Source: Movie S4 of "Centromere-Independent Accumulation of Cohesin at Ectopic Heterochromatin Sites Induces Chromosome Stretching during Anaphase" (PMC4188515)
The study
Cohesin is the protein complex that holds sister chromatids together. The authors ask what determines where cohesin is placed along chromosomes, and whether its position matters for mitosis. They image larval brain neuroblasts with normal or rearranged chromosomes.

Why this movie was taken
It follows the cohesin-loading factor Nipped-B (NIPBL/Scc2) live through cell division in wild-type cells, meaning cells without rearranged chromosomes. Green is a functional Nipped-B-EGFP fusion; red is the histone H2AvD-mRFP1, which marks DNA/chromatin. It is one merged two-colour panel, 21 frames. It appears to correspond to Figure 3C, for which third-instar larval brains were dissected, slightly squashed under a coverslip and imaged by spinning disk confocal microscopy with a 60× objective. No clock or scale bar is visible in the first and last frames, and the frame interval for this movie is not stated. The paper does not say which cells in the field are the neuroblasts of interest.

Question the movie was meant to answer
Where is Nipped-B in the cell, and does its distribution or level on chromatin change during the cell cycle?

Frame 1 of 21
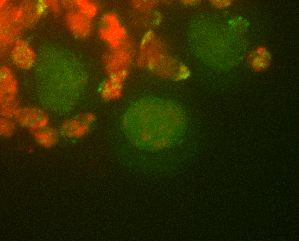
These are neuroblasts, the large stem cells of the larval brain, which divide asymmetrically to renew themselves and bud off smaller ganglion mother cells. Cohesin is a ring that holds sister chromatids together until anaphase. Nipped-B helps load it onto DNA, so where Nipped-B sits indicates where and when loading is possible. From other work, cohesin is loaded from late mitosis or G1 onward, and much of it leaves chromosome arms in prophase. The movie tests whether Nipped-B follows a similar cycle, with H2AvD marking the chromatin.

The large cell at the tissue edge is probably a neuroblast in late interphase or early prophase. Its Nipped-B is concentrated in a broad, rounded nucleus, while the surrounding cytoplasm holds much less, so the nuclear compartment still appears intact. H2AvD forms faint patches there, consistent with chromatin beginning to condense, though interphase heterochromatin could look similar. Nipped-B fills the nucleoplasm fairly evenly, so bound and freely diffusing protein cannot be separated. Two other large cells also carry diffuse Nipped-B, but without clear chromatin in this plane their stage is uncertain. The small neighbours, probably ganglion mother cells or neurons, have compact, H2AvD-rich nuclei. The bright crescents and specks beside some of them may not be Nipped-B on chromatin.

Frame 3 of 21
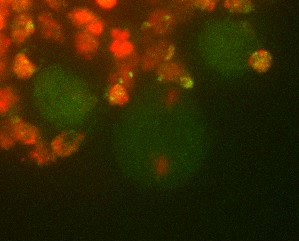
The neuroblast at the tissue edge has gone through nuclear envelope permeabilisation and separated its chromosomes, which supports the earlier prophase reading. First its H2AvD-marked chromatin condensed into an irregular, branched mass near mid-cell, consistent with prometaphase or metaphase. By now it forms two well-separated masses on opposite sides of the cell, so this is anaphase. At that transition separase is known to cleave the remaining cohesin, freeing the sisters.

Nipped-B left its nuclear compartment before the chromosomes separated. It spread through the whole rounded cell and stays diffuse, with no visible enrichment on the mitotic chromosomes or on the separated sets. The drop in local signal is probably mostly dilution into the larger cell volume, although changes in focus or some degradation could contribute. Weak chromosome binding could be hidden in this haze, but Nipped-B appears largely off chromatin, presumably limiting new cohesin loading. The two other large cells keep their Nipped-B in broad, rounded domains, so the dispersal is specific to the dividing cell.

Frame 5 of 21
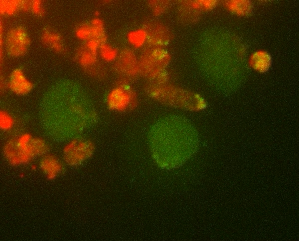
The neuroblast has left mitosis and rebuilt a nucleus, which is taking Nipped-B back out of the cytoplasm. One round, sharply bounded nucleus first appears, small and strongly enriched in Nipped-B, within the large, now dimmer cell. It then swells by roughly a third in diameter and its signal falls by about a quarter, probably because nuclear growth dilutes the imported protein, though focus may contribute. Such growth fits a neuroblast: in other work its nucleus enlarges after sealing while the ganglion mother cell's barely does (PMC8491657). So rapid a return, after a dispersed phase, favours re-import of existing Nipped-B over new synthesis and argues against extensive degradation in mitosis.

Nipped-B is mostly diffuse in the nucleus but brighter along the edge farthest from the tissue, in both stages. H2AvD is faint but slightly raised at the same edge, so this is probably chromatin-bound protein, perhaps near clustered centromeres. Re-entry restores the loader's access to DNA, as expected if cohesin loading resumes from telophase or G1. The smaller daughter cannot be identified confidently, so whether it recovers Nipped-B equally is unknown.

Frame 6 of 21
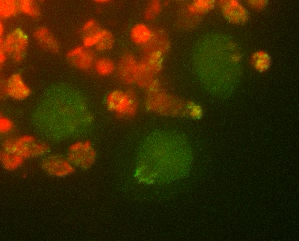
The neuroblast is in early interphase, and its re-imported Nipped-B is now resolving into two populations. Most remains diffuse in the nucleoplasm, which is slightly larger and dimmer than before, consistent with continued nuclear growth. A smaller fraction forms bright, short threads and dots at the nuclear edge farthest from the tissue, where there was only a soft bright rim. Freely diffusing protein would not hold such a pattern, so this fraction is probably bound to decondensing chromosomes, perhaps in a region where centromeres remain clustered after anaphase. H2AvD is weak but raised at the threads, which supports this, although the tissue has shifted and a new focal plane could have sharpened them. The threads lie on the side toward which the outer sister set had segregated, so they probably face its former spindle pole.

The two other large cells offer only slight support: each has faint patches along one side of its diffuse Nipped-B domain, with little extra Nipped-B where H2AvD is strongest. If the threads are chromatin-bound, the loader has re-engaged DNA soon after nuclear reformation, although cohesin loading itself is not visible.

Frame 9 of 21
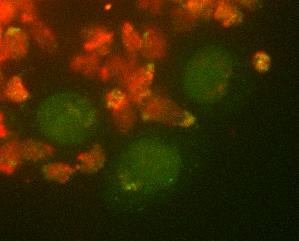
The neuroblast stays in interphase, and its Nipped-B keeps the two populations seen earlier: a large diffuse nucleoplasmic pool and a small concentrated one at one edge. The bright threads shorten to a few dots and dim, while the H2AvD with them becomes brighter. That overlap strengthens the case that this fraction is chromatin-associated. The dimming probably reflects chromosomes decondensing and spreading the bound sites, but the tissue is drifting, so a changed focal plane could explain both trends.

The cluster now sits in a notch at the nuclear border. A newborn ganglion mother cell pressed there is unlikely, because the other sister set moved to the opposite, tissue-facing side and the cluster arose as the rim of this same nucleus. In another recording from this study, the cohesin subunit Rad21 also gathers at the edge of a new neuroblast nucleus opposite the ganglion mother cell. The third large cell, undivided, strengthens a similar arrangement: its Nipped-B becomes up to 30% brighter over H2AvD patches along one side of the nucleus. The second large cell shows little of this as its H2AvD patches begin to sharpen. A few faint Nipped-B-channel specks in or around the cytoplasm have no H2AvD and are unexplained.

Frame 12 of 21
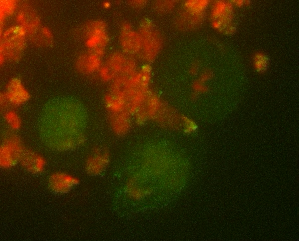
A second neuroblast, the one at the tissue edge farther from the first divider, has now entered mitosis, repeating the Nipped-B cycle independently. Its chromatin condenses first: H2AvD patches sharpen while Nipped-B is still held in a bounded nucleus and is no brighter on them than elsewhere. These patches had carried little extra Nipped-B before, so this cell alone is weak evidence for release. The third large cell says more: Nipped-B over its H2AvD patches falls from about 30% to 13% above the surrounding pool while its nucleus stays intact. This suggests the loader leaves chromatin before the envelope opens, as human Scc2 does in prophase (PMC5621834), though drift could contribute.

Within the next frame, Nipped-B of the second cell floods the much larger cell volume and dims, as expected when the envelope becomes permeable. The condensed chromosomes then move from off-centre toward mid-cell, consistent with spindle-driven congression in prometaphase, and show no visible Nipped-B enrichment.

The first neuroblast and the third large cell keep nuclear Nipped-B, so bleaching alone cannot explain the loss. In the first, the bright dots have faded while H2AvD remains, so its chromatin-associated Nipped-B may be decreasing, or drifting out of focus.

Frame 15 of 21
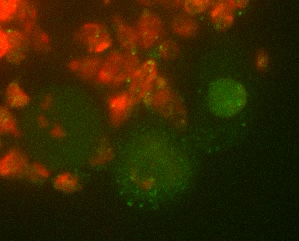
The second neuroblast completes chromosome segregation and rebuilds a nucleus that re-imports Nipped-B, repeating the first cell's cycle. Its chromosomes align into a metaphase plate, then one H2AvD mass appears near the cell's outer side; its partner is probably out of focus. Nipped-B stays diffuse, with no clear enrichment on either the plate or the segregated mass. One frame later, a small, round, Nipped-B-rich nucleus lies near the outer edge, so bulk recovery follows segregation. Its brighter dots face outward, probably toward the spindle pole. Centromeres lead in anaphase, so this supports, without proving, the earlier idea of Nipped-B near clustered centromeres.

The third large cell also enters mitosis. H2AvD patches sharpen inside a still-bounded nucleus, and Nipped-B over them is now no brighter than the surrounding pool, completing the decline that began in the previous interval. Only then does Nipped-B disperse through the cell, so release from chromatin probably precedes envelope permeabilisation. Its chromosomes remain scattered through the current frame, consistent with prometaphase. Opposite changes in neighbouring cells argue for cell-cycle control.

The first neuroblast's nuclear border blurs, possibly through drift. Its cytoplasmic specks multiply clearly, still without H2AvD, and remain unexplained.

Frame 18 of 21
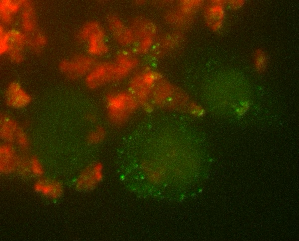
The third neuroblast passes from metaphase into anaphase with Nipped-B still dispersed. Its scattered chromosomes gather into a narrow, mid-cell H2AvD bar, consistent with a metaphase plate seen edge-on, which persists for two frames. A smaller H2AvD mass lies near the cell's edge meanwhile; it could be a chromosome not yet aligned or a neighbouring nucleus. The centre then clears and an H2AvD mass appears near one side, probably a segregated sister set, though its partner cannot be distinguished from neighbouring nuclei. Neither stage shows visible Nipped-B enrichment on chromosomes, as in the first two divisions.

The second neuroblast's new nucleus swells and its diffuse Nipped-B dims, consistent with dilution during growth. Its faint dots sharpen into a bright edge cluster with weak H2AvD overlap. Repetition of the first cell's sequence makes focal drift a less likely sole explanation and supports renewed chromatin association after mitosis.

The first neuroblast stays in interphase with a diffuse nuclear pool. Its peripheral specks roughly double in number and lack H2AvD, and a few now appear around the second neuroblast too. They may be autofluorescent vesicles rather than Nipped-B, especially since similar specks appear among small cells.

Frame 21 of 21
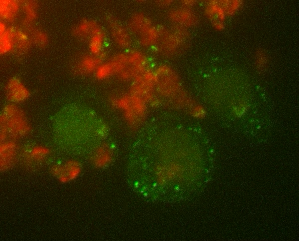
The third neuroblast leaves mitosis and rebuilds a Nipped-B-rich nucleus, the third such recovery in this field. The nucleus first appears small, evenly filled and against the side where its H2AvD mass had segregated. It then swells by about half in diameter in one frame, and more slowly and with some dimming in the next, while taking a more central position. This suggests rapid import and recentering, although the first small nucleus could belong to the other daughter. Dots of Nipped-B emerge after the diffuse pool, along the edge facing the former pole and with faint H2AvD overlap. That order again fits bulk import first and chromatin binding second, probably near clustered centromeres.

The second neuroblast keeps its edge cluster while its diffuse pool fades slightly. The H2AvD-negative specks that had begun to appear around it remain and tend to become more numerous, as they did around the first. Together, the three divisions show Nipped-B dispersed without visible chromosome enrichment through mitosis, then re-engaging chromatin soon after, which would permit new cohesin loading.

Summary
Nipped-B helps load cohesin rings onto DNA, so its location limits when loading can occur. Three large cells, probably neuroblasts, divide one after another. The frame interval is unknown, so times are frame numbers. In interphase nuclei, Nipped-B forms a diffuse nucleoplasmic pool, often with a small concentration overlapping H2AvD. As chromosomes condense and the nuclear boundary opens, Nipped-B spreads through the cell and dims. It shows no clear enrichment on chromosomes through segregation: its level on and beside them agrees within about 6%. A compact nucleus then re-forms and refills with Nipped-B, and swells and dims as it grows. Nipped-B dots or threads sharpen at one nuclear edge, probably on chromatin, since H2AvD is also raised there.

The first cell disperses Nipped-B by frame 2, segregates by frame 3, has a refilled nucleus by frame 4 and shows threads at frame 6. The second is in prophase at frame 10, disperses Nipped-B by frame 11 and has a new nucleus by frame 15. The third is in prophase at frame 13, disperses Nipped-B by frame 14, segregates by frame 18, and has a refilled nucleus at frame 19 with dots from frame 20. In neuroblasts timed elsewhere, about nine minutes separate pore disassembly from nuclear resealing (PMC8491657), so a frame probably spans a few minutes.

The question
The movie answers partly. It clearly shows Nipped-B mainly nuclear in interphase (frames 1, 9), dispersed in mitosis (frames 3, 12, 15, 18) and nuclear again afterwards (frames 5, 15, 21). Three divisions at different times, beside cells that keep nuclear Nipped-B, rule out bleaching alone and support cell-cycle control. Chromatin association falls at mitotic entry, most clearly in the third cell (frames 10–13), and returns soon after exit (frames 6, 18, 21). Its amount is less certain: the diffuse pool could hide weak binding, H2AvD is faint in new nuclei, and focus drifts. The movie cannot show whether total Nipped-B changes, or when cohesin is actually loaded.

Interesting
1. Re-formed nuclei gather Nipped-B at the edge probably facing the former spindle pole. In another movie of this study, Rad21 also gathers at the edge of a new neuroblast nucleus opposite the ganglion mother cell, so loader and cohesin may share this region. It could be clustered centromeres or another binding-rich region. Fairly high confidence in the pattern, low in its identity. Test: image Nipped-B with Rad21, a centromere marker (CID) and a nucleolar marker, in z-stacks.

2. In the third cell, Nipped-B over condensing H2AvD patches falls from about 30% above the surrounding pool (frame 10) to none (frame 13) while the nucleus is still bounded; the second cell agrees but had little overlap to lose. Release may therefore precede envelope opening. Human Scc2 also leaves chromatin in prophase, even when cohesin stays on, and mitotic kinases are suspected (PMC5621834). Moderate confidence, limited by drift and mainly one cell. Test: faster imaging with an envelope marker, FRAP, and kinase inhibition.

3. H2AvD-negative specks accumulate around the first cell (from about frame 13) and the second (from about frame 18), while nuclear Nipped-B fades by about a third in the first cell after frame 5. Bleaching alone is unlikely, as the third cell's interphase signal is nearly steady over frames 2–12; nuclear growth and drift may contribute. The specks may be autofluorescent vesicles or degradation compartments, perhaps caused by squashing or light. A Rad21-EGFP movie from this study shows no such build-up, though its imaging may differ. High confidence that they accumulate, low in their identity. Test: image brains lacking EGFP, add lysosome markers, and reduce illumination.

